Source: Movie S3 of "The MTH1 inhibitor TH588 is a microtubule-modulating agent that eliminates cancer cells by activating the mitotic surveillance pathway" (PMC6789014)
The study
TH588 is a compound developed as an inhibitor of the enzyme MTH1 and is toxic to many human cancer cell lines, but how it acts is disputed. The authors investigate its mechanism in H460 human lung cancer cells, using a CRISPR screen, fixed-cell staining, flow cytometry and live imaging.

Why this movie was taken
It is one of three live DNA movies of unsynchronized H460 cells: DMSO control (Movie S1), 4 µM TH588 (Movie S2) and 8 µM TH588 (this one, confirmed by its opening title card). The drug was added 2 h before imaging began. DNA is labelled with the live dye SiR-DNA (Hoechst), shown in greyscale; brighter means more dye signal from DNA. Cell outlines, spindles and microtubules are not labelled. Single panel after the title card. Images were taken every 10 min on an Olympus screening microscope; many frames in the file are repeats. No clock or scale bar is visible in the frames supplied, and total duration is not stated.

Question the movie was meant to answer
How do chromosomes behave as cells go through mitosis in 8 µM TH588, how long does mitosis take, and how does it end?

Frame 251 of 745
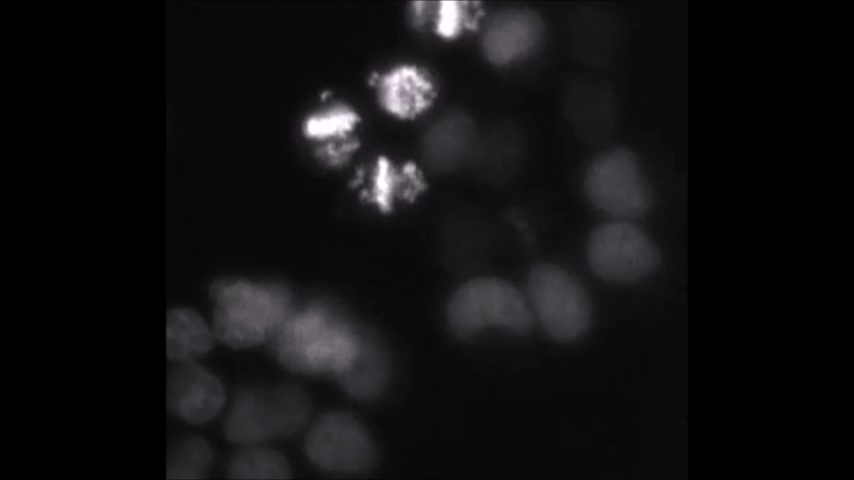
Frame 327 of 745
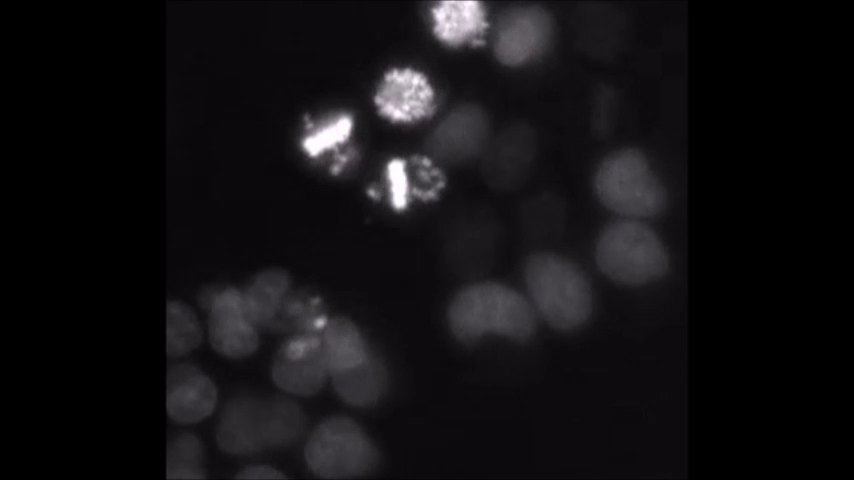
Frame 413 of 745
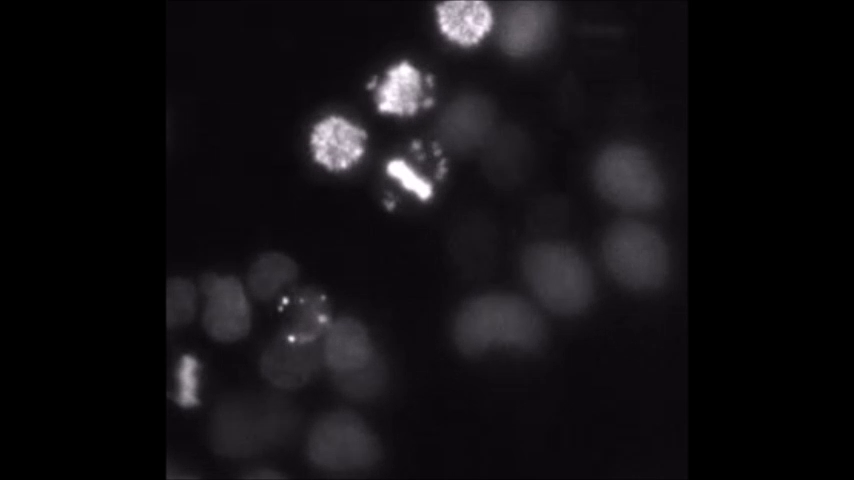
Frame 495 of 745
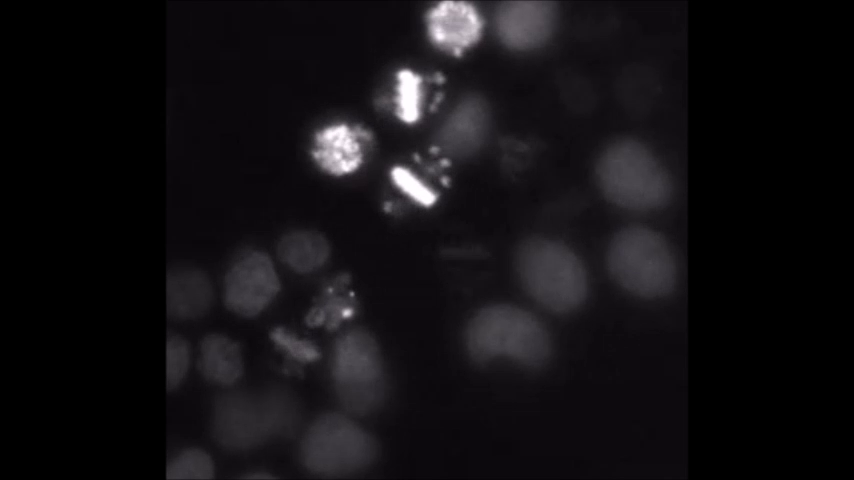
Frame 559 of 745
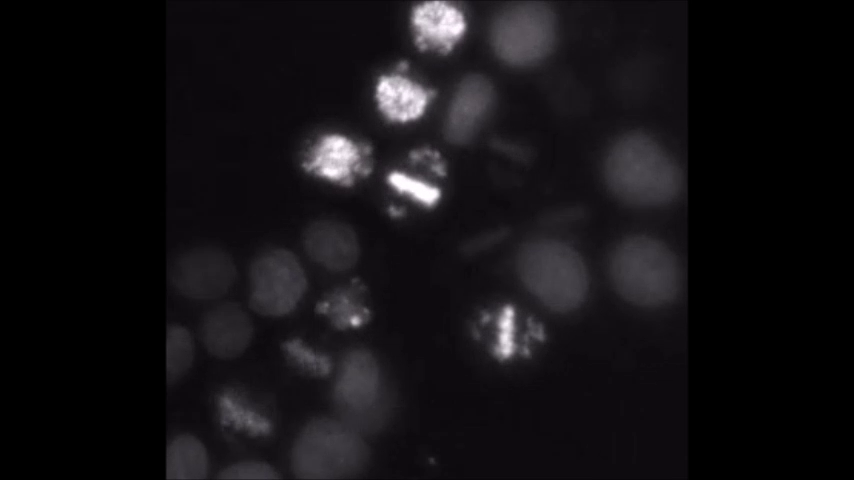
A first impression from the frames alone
Unaligned chromosomes are split unequally between the two sides, and the richer side stays the same for most of a day. Seen: the lowest cell has a large group on one side of its plate and a smaller group on the other, and as the whole array turns the larger group stays with the same side through 743. The leftmost cell also has one large and one small group, and the middle cell's visible stragglers lie mostly on one side. Known: mother and daughter centrosomes differ, and centrosome age has been reported to bias kinetochore-microtubule stability and polar chromosome retention in human cells. Inference: TH588 may trap chromosomes preferentially at one pole, perhaps the older one, or the bias may simply preserve where chromosomes lay at nuclear envelope breakdown.

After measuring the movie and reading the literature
Stranded chromosomes stay lopsided in a stalled cell
In one of eight measured drug-stalled cells, the chromosomes that failed to line up stayed more numerous on the same side of the spindle for about 21 hours, and two neighbours did so for 5 to 8 hours, but nothing here shows whether that side was chosen or fell out by chance.

The two tests that would settle the cause could not be run: no pole is marked for centrosome age, and single chromosomes cannot be followed at 10 minutes per image. What follows concerns which side is richer, not why.

When a cell divides, chromosomes normally gather on a plate between two spindle poles. In 8 µM TH588 many stay stranded beside it. The first reader noticed that the stranded groups are unequal and the richer side does not change.

For the lowest cell this is right. With repeated frames removed and each image turned to match the plate, the same side carried more light in 127 of 127 images, about 21 hours. Blob counts were 3.6 against 1.4, ahead in 119 images, tied in 7, behind in 1. The plate turned about 93 degrees meanwhile, which argues against uneven illumination or a bright neighbour. A stricter contrast measure agreed in only 88 of 127, and some stragglers on the poorer side are blurred. The left and middle cells kept one richer side for about 8 and 5 hours, the left cell with a fading bias.

It is not general. The same measure on eight cells gave a lasting bias in these three; the top cell was even (3.58 against 3.52), the two right-edge and bottom-left cells had no steady blob bias, and the right cell evened out and collapsed. At 4 µM, one of four cells was clearly lopsided, with few stragglers. No lasting stragglers were seen in the DMSO frames viewed.

The imbalance was present at the first plate: 81% of off-plate light on the later-rich side in the lowest cell, 93% in the left. The simplest inference is that stragglers are held at the pole they first joined. Later work shows TH588, like low nocodazole, stabilises kinetochore microtubules and traps chromosomes around poles. An off-centre spindle fits the left cell but not the lowest.

An older-centrosome bias is published for low nocodazole at 58-72%, so it would be unsurprising here, but it is untested. With about ten stragglers, 8 to 3 is ordinary chance (p=0.23), and three lopsided cells of eight fit that.

The paper shows one-sided stragglers in a fixed cell (Fig. 2A) and two-sided groups live (Fig. 2C); I found no count by pole or over time. What is left as new is small: one long record of known trapping. A cenexin marker with SiR-DNA z-stacks would decide: random splitting between old and young poles refutes the age idea; frequent pole switching refutes trapping.

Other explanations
1. Chance split then trapping (about 50% as origin). For: only 3 of 8 cells are clearly lopsided for hours; illustrative splits of 8:3 and 10:3 give p=0.23 and 0.09, 10:2 gives 0.04. Against: no exact counts.
2. Off-centre spindle at envelope breakdown (about 20%). For: left cell, nucleus centre 9-11 px toward the rich side at first plate; right 2-5 px, though its bias faded. Against: lowest cell 2-5 px toward the POORER side; middle about 0. 2D and drift-limited.
3. Older-centrosome bias (about 20%, as a contributor). For: 58-72% of unaligned chromosomes at old centrosomes in low nocodazole (PMC4579388), which TH588 resembles. Against: no age marker, few cells; bias absent with CENP-E inhibitor or taxol.
4. Unequal 'semipolar' spindle (about 10%, overlaps 3). For: Fig. 2A, fixed 4 µM cell with stragglers at one pole. Spindles unlabelled here.
5. Focus or glare alone (under 10% for the lowest cell). Against: rotation, blobs and integrated light agree. For, as a partial contributor: blurred poorer-side stragglers; the light measure leans one way in the top and bottom-left cells where blobs do not.

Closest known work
Nearest: PMC4579388 (passages opened), Gasic 2015: unaligned chromosomes favour the old centrosome in HeLa (58.0-63.9%) and RPE1 (67.8-71.8%) in 10 ng/ml nocodazole; also after monastrol or nocodazole washout. Same: unequal split between poles with suppressed microtubule dynamics. Differs: age-marked population counts, other drug and cells, no day-long following.
PMC8657032 (opened): TH588 and low nocodazole trap chromosomes around poles; U2OS, HeLa, RPE1; fates over 6 h. Same drug and trapping; no per-pole split in passages read.
PMC11252449 (passages opened): about 69% of polar chromosomes at the old pole in RPE1, cenexin/Plk1 dependent.
PMC9101661, PMC6406671 (not opened; a check listing): polar chromosomes and starting position.
Left as new: only that the richer side can persist about 21 h in one H460 cell in TH588. Five searches did not find this.

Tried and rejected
Fixed-threshold tracking missed the right cell; adaptive tracking found it. The 'second bottom cell' track in a check jumped onto the bottom-left cell and was discarded, leaving 8 distinct cells. The first nucleus-to-plate test segmented merged neighbours and was replaced by a check. A check suggested a bottom-left bias (35/39 by light); the blob test did not support it (12/18/8), so it is not claimed. An earlier by-eye reading of three one-sided cells in Movie S2 was narrowed to 1 clear of 4 measured. The middle cell's early and late sides are not linked. No across-cell binomial test: stragglers are not countable and the three cells were preselected.

